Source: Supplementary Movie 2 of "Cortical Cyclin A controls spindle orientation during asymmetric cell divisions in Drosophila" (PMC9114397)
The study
The authors film the precursor cells of the bristle lineage in the back epithelium (notum) of living Drosophila pupae, and ask how cell cycle progression, planar cell polarity and the orientation of division are coordinated, looking at where the mitotic cyclin CycA is in the cell.

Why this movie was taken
It is part of the basic description of CycA in unperturbed (control) cells, here the two daughters of the primary precursor, pIIa (posterior) and pIIb (anterior), labelled with yellow arrows. pIIa divides in the plane of the epithelium, pIIb orthogonally to it. Genotype pneurD-H2B::RFP; CycA::eGFP. Green: CycA tagged with eGFP at its own gene (knock-in). Red: histone H2B::RFP, marking the chromatin of sensory cells. Single panel, dorsal view, posterior to the right, pupae 18-20 h after pupal formation. Each frame combines a z-stack of optical sections 1 µm apart, taken every 3 min. No clock or scale bar is visible in the frames supplied.

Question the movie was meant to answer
Where in the cell is CycA as pIIa and pIIb go through division, and does its distribution differ between the two cells?

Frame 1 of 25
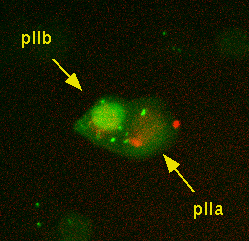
The two cells are the daughters of a bristle precursor, and each makes part of a sensory organ: posterior pIIa gives rise to the external shaft and socket cells, anterior pIIb to the neuron, sheath and a glial cell. From other work, Notch signalling, active in pIIa and blocked in pIIb by inherited Numb, sets these fates, and pIIb normally divides first [PMC2715135]. CycA activates Cdk1 to drive the G2-to-mitosis transition. In many cells it gathers in the cytoplasm during G2, enters the nucleus around prophase and is destroyed by APC/C after nuclear envelope breakdown. The experiment asks where CycA sits as each sister goes through this sequence, and whether planar pIIa and orthogonally dividing pIIb differ.

The sisters are already out of step. pIIb has concentrated CycA in its round nucleus, overlapping H2B, with less in the cytoplasm, so it is probably at late G2 or prophase with its envelope still intact. pIIa keeps CycA spread through nucleus and cytoplasm: the signal is about as strong over its broad H2B-labelled nucleus as just around it and falls off toward the thin cell margin, with no sharp nuclear edge, as expected for a cell still in G2. A brighter H2B patch on that nucleus's rim, facing pIIb, is probably compact heterochromatin. The small CycA-channel puncta could be vesicles, aggregates or autofluorescence; similar ones lie outside the pair, so I would not assign them a role. Neighbouring epithelial cells show only faint CycA.

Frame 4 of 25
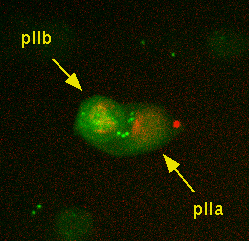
PIIb has entered mitosis: its nuclear envelope has probably broken down, releasing the nuclear CycA into the cell. CycA stayed confined to a sharp-edged nucleus for about 6 minutes. Within the last 3-minute step that boundary vanished, the nuclear signal dropped, and the surrounding pIIb cytoplasm brightened. That rise points to mixing of the nuclear pool with the cytoplasm rather than destruction alone, though APC/C-driven degradation may already have begun. H2B now marks irregular, clumped chromatin, consistent with prometaphase, and pIIb's tapered anterior end has rounded up, as expected when the mitotic cortex stiffens. This supports the earlier reading of late G2 or prophase. No spindle axis is visible yet, so the orthogonal division cannot be judged.

pIIa remains in interphase, probably G2, with CycA still spread through nucleus and cytoplasm without a sharp nuclear boundary. Its compact H2B patch has moved along the nuclear rim, so the nucleus may be turning. Sharing a mother has not synchronised the sisters: nuclear concentration of CycA is timed separately in each cell.

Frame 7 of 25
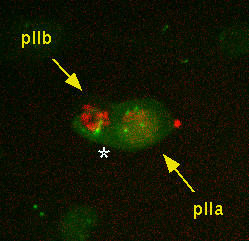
PIIb is destroying its CycA as its chromosomes reach the metaphase plate. The dispersed cyclin still filled the rounded cell 3 minutes after envelope breakdown, dropped to roughly pIIa's level by 6 minutes and is largely gone at 9. Mixing explained the earlier nuclear drop but cannot explain this whole-cell loss, and pIIa kept its signal, arguing against bleaching. APC/C-driven proteolysis is the likely cause; in human cells it targets cyclin A2 even while the spindle checkpoint is active [PMC6712056].

pIIb's H2B has condensed into a bright, clumpy ring with a hollow centre, probably a metaphase plate seen face-on from above. That implies an apical-basal spindle, although a prometaphase rosette could look similar.

As pIIb empties, a straight CycA line becomes visible near the sister boundary. A short streak lay among pIIb's chromosomes at 6 minutes, and a longer, brighter segment stands there now, before any chromosome separation. The diffuse crescent under it is continuous with pIIa's cytoplasm and keeps its signal while the rest of pIIb darkens, so pIIa probably extends around or over pIIb. The line could then be CycA on pIIa's anterior cortex, previously masked by pIIb's brighter signal, though membrane of pIIb remains possible in projection.

pIIa remains in interphase. CycA stays about as bright over its nucleus as before, still without a sharp boundary.

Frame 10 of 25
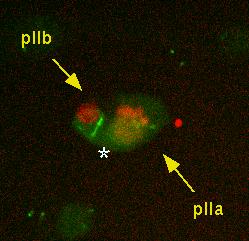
PIIb has divided: its chromosomes separate within 3 minutes of the plate-like ring, and one set then rounds into a larger, dimmer, smoother nucleus, as expected for decondensation after telophase. The second set first lies next to pIIa, then merges with pIIa's H2B signal, where an irregular bright patch remains. It is probably the basal daughter, the future glial cell, lying partly under pIIa in projection. The offset between the sets indicates a tilted rather than purely vertical axis, but depth is not shown.

pIIb's CycA falls to background over the part of the cell clear of pIIa, so exit followed its destruction. The straight CycA line, already present before anaphase, lengthens by about 40% and stays in one place while pIIb's chromosomes part and move away from it. With a second, thinner line it outlines a small polygon, like an apical cell border, around a CycA-poor hole. CycA within this outline rises again while pIIb's cleared region stays dark. I would therefore place the line on pIIa's anterior side, probably as a cortical CycA pool formed in late G2, though without a membrane marker a pIIb descendant's border cannot be excluded.

pIIa is still in interphase. Its nuclear CycA has hardly changed, so the line forms before any sharp nuclear concentration.

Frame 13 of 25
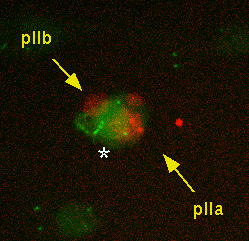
PIIa is probably entering prophase, rounding up while its envelope is still intact. For the first 6 minutes its CycA stayed high over the H2B-labelled nucleus, which edged toward the sister boundary. In the last 3-minute step the posterior side drew in sharply while the anterior tip stayed put, so the elongated cell became compact, apparently pulling its body toward its anterior end. CycA now fills a rounded central domain about three times brighter than the surrounding cytoplasm, more contrast than before, which fits nuclear import under way. Most H2B lies posterior in or beside this domain; chromatin could be pushed to one side, or the nucleus may have moved between recording of the two markers. CycA has not been lost.

A small, smooth H2B-labelled nucleus has separated from the patch over pIIa, supporting its reading as pIIb's basal daughter. The brighter posterior clumps are more likely pIIa's own chromatin, condensing or compact like the patch on its nuclear rim at the start.

The CycA line outlasts pIIb's mitosis, which argues against a role in pIIb's spindle orientation. It is bright at first, then shortens and breaks into segments in the same step in which pIIa rounds, as expected if it belongs to pIIa's cortex.

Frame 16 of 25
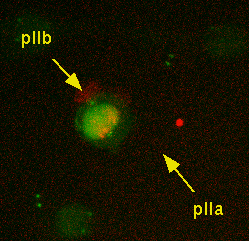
PIIa has now loaded CycA into its nucleus, as pIIb did before dividing, so it is probably in late prophase with its envelope intact. The nuclear domain brightens and by the end is sharp-edged, speckled with H2B and about four times brighter than the dim cytoplasm. The cell continues to round, from oval to nearly circular, its posterior side drawing in toward the fixed anterior tip, so mitotic rounding precedes envelope breakdown here. H2B is strongest at the posterior edge, perhaps early chromosome condensation.

The CycA line disappears as the nucleus fills: a spot and a short segment remain one step before the end, then no clear line. That remaining segment lies on the anterior rim of the rounding pIIa, whose body now fills the area the lines had outlined while pIIb's daughter nuclei lie off to one side. This favours a cortical pool in pIIa. In the authors' control movies of the primary precursor, a similar straight line bends into a cortical crescent as the cell rounds, then breaks up as nuclear CycA rises. Whether cortical cyclin itself moves into the nucleus is a guess.

The first frame of this interval repeats the previous one exactly, so the real time elapsed is probably 6 minutes rather than 9.

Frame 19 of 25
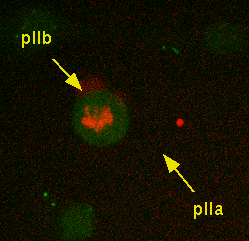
PIIa has entered mitosis and begun clearing CycA, repeating pIIb's sequence. In the first 3 minutes the sharp nuclear boundary blurs while CycA is still concentrated centrally, so the envelope has probably just begun to break down in the already rounded cell. By 6 minutes CycA fills a nearly circular cell around separate H2B-labelled clumps, with the total signal still unchanged, so this step is mixing. By 9 it has dropped evenly across the cell by over 40%, while the chromatin has compacted into a bright, bent mass. Neighbouring cells keep their faint signal, so APC/C-driven proteolysis is likelier than bleaching.

The fall begins before any chromosome separation, as in pIIb, and at a similar pace. Breakdown comes roughly 36-39 minutes after pIIb's. The sisters thus differ in timing more than in this sequence.

CycA-channel puncta among the chromosomes disappear with the diffuse signal; they could be aggregates, vesicles or a transient spindle-associated pool. No clear cortical line is visible. The bent mass suggests prometaphase, so the planar axis cannot yet be judged. pIIb's neighbouring descendant keeps a dim H2B-labelled nucleus.

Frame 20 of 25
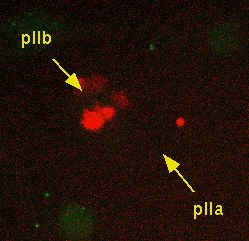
PIIa has now cleared its CycA before its chromosomes have visibly separated. The cyclin that still filled the rounded cell one step ago has fallen to about background, with no nuclear, spindle or cortical pool left, while neighbouring cells keep their faint signal. This fits continuing APC/C-driven proteolysis rather than bleaching. As in pIIb, clearance takes about three frame intervals after envelope breakdown, so the sisters appear to share this destruction programme.

pIIa's chromatin has meanwhile drawn together from a bent, open mass into a dense H2B-labelled body with a smaller posterior lobe. Probably the chromosomes are gathering towards metaphase; the lobe could be chromosomes not yet aligned, an obliquely viewed plate or very early anaphase. The two parts are unequal and touching, so I would not read a division axis from them.

Two dim H2B-labelled nuclei now lie beside pIIa, probably pIIb's daughters, both without obvious CycA; the more posterior one was only a trace at pIIa's edge before.

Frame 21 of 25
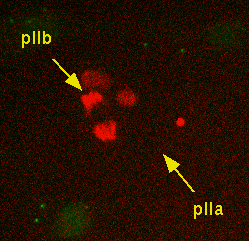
PIIa has entered anaphase: its chromosomes have split into two compact, similarly bright H2B-labelled sets, well apart within one 3-minute step. The sets are probably at late anaphase or early telophase, and the tail from one toward the other may be trailing chromosome arms. CycA was already gone and none has returned, so chromosome segregation follows its loss in pIIa, as in pIIb. Both sisters take about 12 minutes from probable envelope breakdown to separation.

The sets lie side by side in this dorsal view, supporting a planar division, although depth is not shown. Their axis runs more across the anterior-posterior axis than along it. It is nearly perpendicular to the long dimension of the previous chromatin body, which was therefore probably a metaphase plate seen obliquely, with the lobe part of it rather than early anaphase.

The two dimmer nuclei, probably pIIb's daughters, remain distinct and show no CycA above background.

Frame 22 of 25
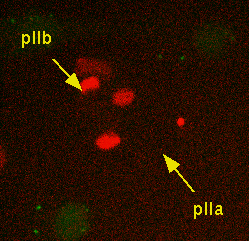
PIIa is driving its two chromosome sets further apart. The distance between them grows by about 70% in this 3-minute step, probably through spindle elongation in late anaphase B, perhaps continuing into telophase. Each H2B-labelled set has tightened into a smooth, dense oval lying crosswise to the division axis, and the trailing tail has been drawn in. So the previous frame was probably mid-anaphase, earlier than the late anaphase or early telophase I suggested. Neither set has visibly decondensed, and without a membrane marker cytokinesis cannot be judged.

Both sets stay distinct and similarly bright along much the same axis, which strengthens the planar reading; the axis still runs mostly across the anterior-posterior axis. The large dim nucleus, probably a pIIb daughter, shifts away and flattens as one set approaches, perhaps pushed by the elongating pIIa. The smaller pIIb daughter nucleus brightens clearly while growing little, and now looks almost as bright as pIIa's sets. Rising nearer the surface would explain this better than entry into mitosis, since it stays smooth and has no CycA.

CycA remains at background around all these nuclei, with no cortical or nuclear pool, while the neighbouring epithelial cells keep their faint signal.

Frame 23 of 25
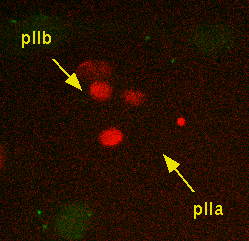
PIIa is leaving mitosis: both chromosome sets are probably decondensing and re-forming nuclei in telophase. The set next to pIIb's daughters has changed from a dense bar to a rounder, paler H2B-labelled nucleus within this 3-minute step. Its sister has also rounded but stays brighter, so the first may be slightly ahead, although a difference in depth could also explain this.

The sets stop separating and come about a fifth closer together. This probably reflects spindle disassembly and the daughters relaxing after anaphase elongation, though a tilt in depth would also shorten the projected distance. Both remain side by side, still consistent with a planar division. Cytokinesis still cannot be judged.

The large dim nucleus, probably a pIIb daughter, fills out again as the nearby set moves away, which fits the suggestion that elongating pIIa was pressing on it. The smaller dim nucleus shifts posteriorly and fades, perhaps by moving deeper.

Neither new pIIa nucleus shows CycA above background, so the cyclin has not reaccumulated at mitotic exit.

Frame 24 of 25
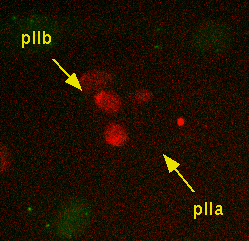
PIIa's two daughters are re-forming interphase nuclei. The nucleus nearer pIIb's daughters has expanded by about a third; its brighter anterior edge may be chromatin still unpacking or overlap with the neighbouring nucleus. The slower set has also become a rounder, paler, speckled H2B-labelled nucleus, but is hardly larger, so it is decondensing later, probably by a frame interval or more. Part of the paling may be a general fall in H2B signal, because the background dims too.

The two nuclei come closer again, by about a quarter, mostly because the one near pIIb's daughters moves back. This supports relaxation after anaphase, though a tilt in depth remains possible. pIIb's large dim daughter nucleus moves the same way, as if the cells are settling together into the space pIIa no longer occupies. The smaller one shifts posteriorly and fades further, probably deeper.

CycA stays at background in all four descendants, despite faint signal persisting in neighbouring cells. From other work, pIIa's daughters become the shaft and socket cells and do not divide again, whereas one pIIb daughter does [PMC2715135], so only that cell would be expected to rebuild CycA for another mitosis.

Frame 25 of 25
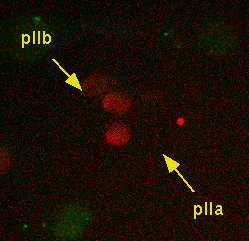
The daughter nucleus nearer pIIb's descendants continues to expand toward an interphase form, while its sister keeps its size and only pales. Both become more even, but another sensory nucleus at the field edge and the background dim by a similar fraction in this step, so the paling alone is not evidence of unpacking: bleaching, focus or display could produce it. The two draw only about a tenth closer, less than in the previous step, so the post-anaphase relaxation is probably ending. pIIb's large dim daughter nucleus narrows and moves toward them. The smaller one fades to a trace after drifting posteriorly, probably by going deeper; the glial cell does die in this lineage, but at 21-24 h after pupal formation [PMC2715135], and no bright condensed body is seen.

CycA stays at background in these descendants, so about 12 minutes after pIIa's anaphase none has visibly rebuilt it.

Across the movie, both sisters concentrate CycA in the nucleus, disperse it at probable envelope breakdown and clear it before anaphase. They differ clearly in timing and apparently in division orientation. They probably also differ at the cortex: the transient line formed before pIIa's nuclear concentration, stayed while pIIb divided and broke up as pIIa rounded, so it is best read as a pIIa pool.

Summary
CycA activates Cdk1 to start mitosis; from other work, APC/C then has it destroyed. The two sisters run this sequence separately.

At 0 min pIIb already concentrates CycA in its nucleus, while pIIa keeps it spread through nucleus and cytoplasm. pIIb's envelope probably breaks down near 9 min, mixing CycA through the rounding cell. CycA is largely gone by 18 min, and the chromosomes separate near 21 min. Their partial overlap with pIIa in projection fits a tilted, roughly orthogonal division.

A straight CycA line is visible near the sister boundary from 15-18 min, longest around 27 min. It breaks up near 36 min as pIIa rounds, and is gone when CycA fills pIIa's nucleus. One frame (14) repeats the one before it, so later times probably run 3 min late: pIIa's sharp nuclear CycA comes at 42-45 min, probable envelope breakdown at 45-48, CycA at background by 54-57 and anaphase at 57-60, with the sets side by side. The chromosomes then decondense, and CycA stays at background in the visible descendants to the end.

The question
In both cells CycA is concentrated in the nucleus (frames 1 and 16), dispersed after probable envelope breakdown (frames 4 and 17-18) and cleared before anaphase (frames 7 and 20). This part differs in timing rather than in order.

The cortex probably does differ. The line the authors mark with an asterisk (frames 7-13) fits a cortical crescent in pIIa: it stays in place while pIIb divides, CycA around it persists when the rest of pIIb is empty, and it breaks up in the step when pIIa rounds toward it. The authors' description of this movie also assigns a crescent to pIIa and none to pIIb. The movie alone cannot prove it without a membrane marker or depth, and it begins after pIIb's G2, when a pIIb crescent would be expected. This is one pair.

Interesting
First, cortical CycA comes before sharp nuclear concentration and fades as that develops. The authors' control movies of the primary precursor show the same order, and there the line is absent in a dsh1 mutant, which argues against autofluorescence. In the primary precursor CycA is reported at the apical-posterior cortex in late G2 and early prophase, upstream of the spindle-tethering protein Mud [PMC12084343]; in pIIa the line lies anteriorly, facing pIIb. Contact with pIIb might place it. Confidence is good for the order and moderate for the cell. A membrane marker, and laser removal of pIIb, would test this.

Second, the sisters enter mitosis roughly 36-39 min apart, yet each takes about 12 min from probable envelope breakdown to anaphase. Fate may set entry while a shared programme sets destruction. The delay is clear here, its cause a guess. Measuring many pairs with altered Notch, or with altered Cdk1 activation, would test it.

Third, pIIa's chromosome sets separate mostly across the anterior-posterior axis, about 40-50 degrees away from the perpendicular to the earlier line, then draw back together. If cortical CycA guides the spindle, the guidance was loose here, or neighbours or later cell movement turned the axis. Confidence in the projected angles is high, but low for the mechanism. Spindle and cortex markers in 3D, across several organs with and without cortical CycA, would test it.

